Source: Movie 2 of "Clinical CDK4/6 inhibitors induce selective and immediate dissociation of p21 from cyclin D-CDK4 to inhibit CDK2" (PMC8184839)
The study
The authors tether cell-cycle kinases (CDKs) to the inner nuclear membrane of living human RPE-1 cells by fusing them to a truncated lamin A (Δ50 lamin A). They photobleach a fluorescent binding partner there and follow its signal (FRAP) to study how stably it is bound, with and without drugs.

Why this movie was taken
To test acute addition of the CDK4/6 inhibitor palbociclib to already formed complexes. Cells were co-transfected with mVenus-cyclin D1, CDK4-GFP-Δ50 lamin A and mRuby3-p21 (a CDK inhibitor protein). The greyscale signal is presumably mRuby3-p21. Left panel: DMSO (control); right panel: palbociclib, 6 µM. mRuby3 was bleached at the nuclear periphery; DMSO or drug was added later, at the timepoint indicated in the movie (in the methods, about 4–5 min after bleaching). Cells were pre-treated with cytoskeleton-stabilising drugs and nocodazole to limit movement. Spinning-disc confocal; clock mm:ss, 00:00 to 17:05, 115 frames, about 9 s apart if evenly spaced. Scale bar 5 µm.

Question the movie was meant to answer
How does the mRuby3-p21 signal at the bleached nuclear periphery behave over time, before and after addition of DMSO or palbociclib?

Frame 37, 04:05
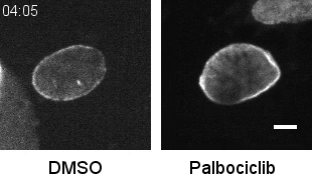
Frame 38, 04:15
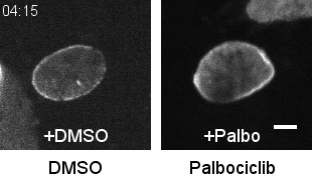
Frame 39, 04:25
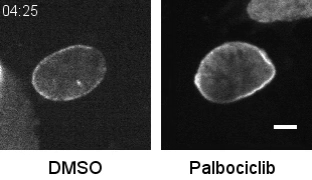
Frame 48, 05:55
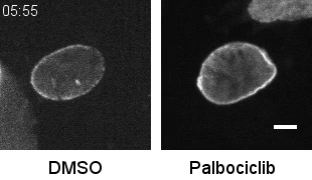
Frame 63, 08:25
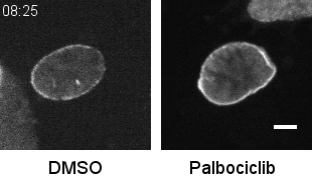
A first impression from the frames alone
Palbociclib mobilises p21 already bound to tethered CDK4, at nearly all bleached sites. Frames: the bleached rim is almost static from 00:25 to 04:05. It brightens from 04:25, is a continuous rim by 05:55 and nearly matches the unbleached rim by about 08:15. DMSO gives no step. Established knowledge: palbociclib occupies CDK4's ATP pocket, and one proposed model says it does not bind trimers that contain p21. Inference: the drug reaches complexes that already hold p21, or a pool in rapid equilibrium with them, and speeds p21 release. The near-complete refill leaves room for only a small drug-resistant fraction.

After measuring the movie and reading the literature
Palbociclib quickly loosens p21 from CDK4
In the one drug-treated cell shown, the p21 protein that had been almost fixed on CDK4 at the nuclear edge began to exchange within about ten seconds of adding palbociclib, refilling a bleached patch with a half-time of about one minute; the source paper already reports this as its main result.

Does palbociclib act on CDK4 that already carries p21? Here CDK4 is pinned to the inner nuclear membrane, one stretch of p21 is bleached, and drug or DMSO is added about four minutes later. The movie holds one cell of each kind. It cannot test where the drug binds: there is no dose series, drug-resistant CDK4 or purified complex.

The observation is real. In the drug cell the bleached stretch, relative to the unbleached rim, crept from 0.16 to 0.24 by 04:05, then reached 0.53 at 05:05, 0.74 at 05:55 and 0.96 at 08:25, with a half-time of 59 s. The rate rose about 14-fold at addition, and nine combinations of region and reference agree. The DMSO cell read 0.28 at 04:05 and 0.29 at 05:55. A stage or focus jump at 04:15 lasts one frame.

Some measurements temper the first reader's wording. The drug cell crept three to four times faster than DMSO before addition. The final refill is 95-98% against the unbleached rim but 80-82% against the nucleoplasm, the paper's kind of reference. With that reference the DMSO cell also shows a weak first-minute rise, absent with the other two references. So 'nearly all sites' depends on the ruler; the step does not.

After the drug the unbleached rim, flat until then, fell about 2% per minute for four minutes while the bleached arc filled, and the whole-rim total barely changed. In this cell p21 changed places and rebound; the envelope did not empty. Refilling showed no order from edge to centre, which argues against sideways sliding.

The mechanism is inferred, with good support. Spontaneous exchange in DMSO is too slow for the drug merely to catch CDK4 after p21 has left. The paper shows that tethered CDK4 hardly moves, that cyclin D1 does not speed up, that p27 and CDK6 complexes do not respond, and that immunoprecipitated complexes lose p21.

None of this is new. It is the paper's title, this movie's legend and Fig. 3c, with 21 palbociclib and 14 DMSO cells. The text states rapid and complete recovery and access to pre-formed trimers, against the opposing model. An independent abemaciclib study agrees. The other movie tests a different pair and only shows what fast exchange looks like.

Verdict: a correct reading, slightly overstated on completeness, already published as the main result.

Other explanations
(1) Focus or stage jump (less than 0.02): real in frame 38, but the unbleached rim is back in one frame and the arc refills for about four minutes.
(2) Display scaling (less than 0.01): unbleached rim and neighbour nucleus do not rise.
(3) Choice of reference or region (less than 0.01 for the step): nine combinations agree; it does change the plateau.
(4) Sideways movement of tethered CDK4 (about 0.02): no edge-first refilling; CDK4-lamin reaches only about 0.1 in 15 min (Fig. 1c), although that control is without drug.
(5) Cyclin D1-p21 leaving as a pair (about 0.02): cyclin D1 does not speed up (Supp. Fig. 3d).
(6) Drug catching only CDK4 from which p21 has already left (about 0.08): DMSO exchange, at most about 0.01/min by the rim reference, is too slow for a one-minute refill; not excluded structurally.
(7) Difference between the two cells (about 0.01): the drug cell crept faster beforehand, but the 14-fold change is within it.
(8) Effect through a target other than CDK4 (about 0.03): no resistant mutant was tested; three inhibitors and the C-lobe chimera argue against it.

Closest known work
PMC8184839 (opened; source): same experiment, result and conclusion; nothing in the finding is left as new. PMC9709041 (passages opened): abemaciclib lowers p21 but not p27 on CDK4-cyclin D in T47D by IP-MS, and the authors report no p21 displacement from CDK6-cyclin D; different drug and assay. PMC8596008 (passages opened): describes both models of drug binding and finds arrest does not need p21/p27; no p21 exchange in the passages read. Guiley et al. 2019 (PMC7592119): not in the open collection, known only through citing papers; opposite view on trimers.

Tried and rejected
Rejected: focus, drift, saturation and display artefacts; a rise in unbleached sectors (none); a DMSO step (none with rim or no reference; weak with nucleoplasm reference); edge-first refilling (not seen); net loss of p21 from the rim (not seen). Withdrawn from my first draft: using the larger DMSO decline as evidence on p21 loss, and a resistant fraction of 'at most a few percent'. Five searches found no earlier report of the acute effect.

